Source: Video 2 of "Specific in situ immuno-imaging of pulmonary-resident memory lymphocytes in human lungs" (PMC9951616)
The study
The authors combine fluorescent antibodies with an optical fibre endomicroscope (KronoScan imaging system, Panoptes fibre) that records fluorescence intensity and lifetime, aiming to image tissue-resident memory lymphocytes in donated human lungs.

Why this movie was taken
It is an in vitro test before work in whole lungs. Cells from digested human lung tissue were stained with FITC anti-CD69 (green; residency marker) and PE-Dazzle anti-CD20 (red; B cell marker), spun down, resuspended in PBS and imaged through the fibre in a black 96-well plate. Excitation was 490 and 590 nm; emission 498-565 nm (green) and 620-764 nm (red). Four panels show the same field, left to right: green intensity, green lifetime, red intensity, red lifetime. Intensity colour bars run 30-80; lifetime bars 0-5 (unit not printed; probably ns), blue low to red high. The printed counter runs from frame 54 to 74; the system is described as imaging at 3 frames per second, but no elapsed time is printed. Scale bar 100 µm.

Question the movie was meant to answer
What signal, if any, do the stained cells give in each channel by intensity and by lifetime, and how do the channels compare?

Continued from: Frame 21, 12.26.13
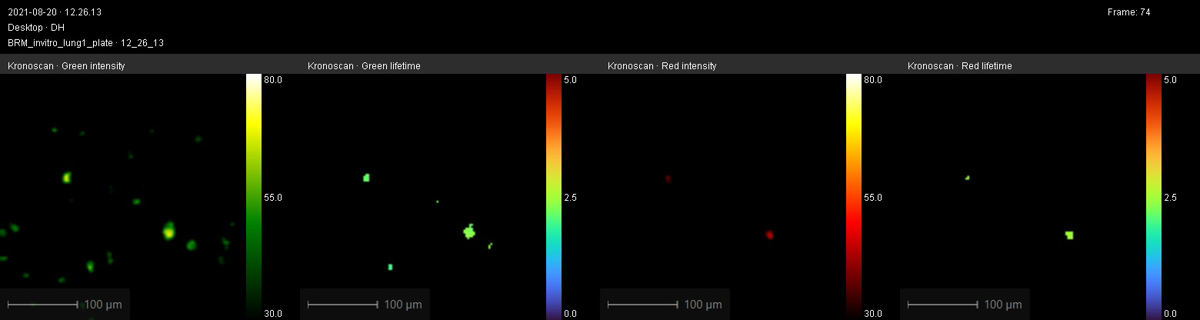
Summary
Antibody binding should mark CD69, which helps lymphocytes stay in lung tissue, and CD20, a B-cell membrane protein, on cells freed by digestion. Frames 54-74 probably span about 7 seconds, if 3 frames per second holds. The cells behave as passive cargo throughout. PBS carries them back and forth in frames 54-57, slows around frames 58-60, then picks up again. Neighbouring cells move by different amounts, as in sheared fluid. At frame 62 signal floods the whole fibre field for about 15% of the scan and the cells are displaced; a jolt of the fibre or fluid is likely, its trigger unknown. By frame 63 a largely new set of cells is in view. A bright two-marker candidate enters at frame 65 and stays to frame 74, while a dimmer neighbour stays fixed, probably at the fibre face. Many cells give FITC-channel signal, but few give PE-Dazzle-channel signal. Signals flicker as cells cross the shallow focus, too fast for antigen turnover. Fewer cells are in view at the end, about 10 against 45, perhaps through washing or settling.

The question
The movie answers this partly. It clearly shows that single cells give FITC anti-CD69-channel signal, with widely varying intensity but lifetimes mostly 1.5-2.0 (frames 54-73). PE-Dazzle anti-CD20-channel signal is rarer and weaker, and becomes common only in FITC-bright cells. Its lifetimes are mostly 1.8-2.4, occasionally near 3 (frames 58, 61, 66), where few photons make the fit doubtful. In most cells the PE-Dazzle value exceeds FITC by only 0.2-0.4. A similar offset appears in the companion CD69/CD103 recording, so it may belong to the channels, and lifetime separates the two labels poorly. Both channels also lengthen together at frame 74, suggesting a measurement shift. Unequal PE-Dazzle-to-FITC signal among cells (frames 65, 68, 72-73) argues against simple spillover. Without unstained and single-stained cells here, neither residency nor B-cell identity is established. Lifetime may help more against tissue: unlabelled lung in a companion recording reads about 2.4-2.9 in the FITC channel, longer than these cells.

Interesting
First, some FITC-bright cells are almost blank for PE-Dazzle (frames 61, 65), including a compact one about 10 µm across. They could be CD69-positive T or NK cells. The contrast is fairly certain, the identity a guess. Adding CD3, CD56 and CD103 antibodies and sorting by flow cytometry would test it; CD69 alone cannot separate residency from recent activation.

Second, two left-edge bodies at frame 61 have PE-Dazzle-channel lifetimes about 1 longer than FITC, whereas the persistent candidate shows only the usual small gap despite stronger PE-Dazzle signal. The two tests for a second emitter therefore pick different cells. Either could be an autofluorescent macrophage, a doublet or a B cell; the candidate's 20 µm width is weak evidence, since most bodies measure 12-23 µm. Confidence in any identity is low. Confocal imaging with CD19, CD68 and a nuclear dye, beside unstained cells, would distinguish them.

Third, the frame 62 flood has the outline of the fibre field, and similar bands appear in companion recordings of lung digest and blood cells. It is therefore unlikely to be a lung fragment, with fair confidence. The tip touching pelleted cells, trapped antibody or the well surface could cause it, as could stray light. Imaging a PBS-only well and a pellet while logging tip position would test this, and would matter before moving a fibre through whole lung.

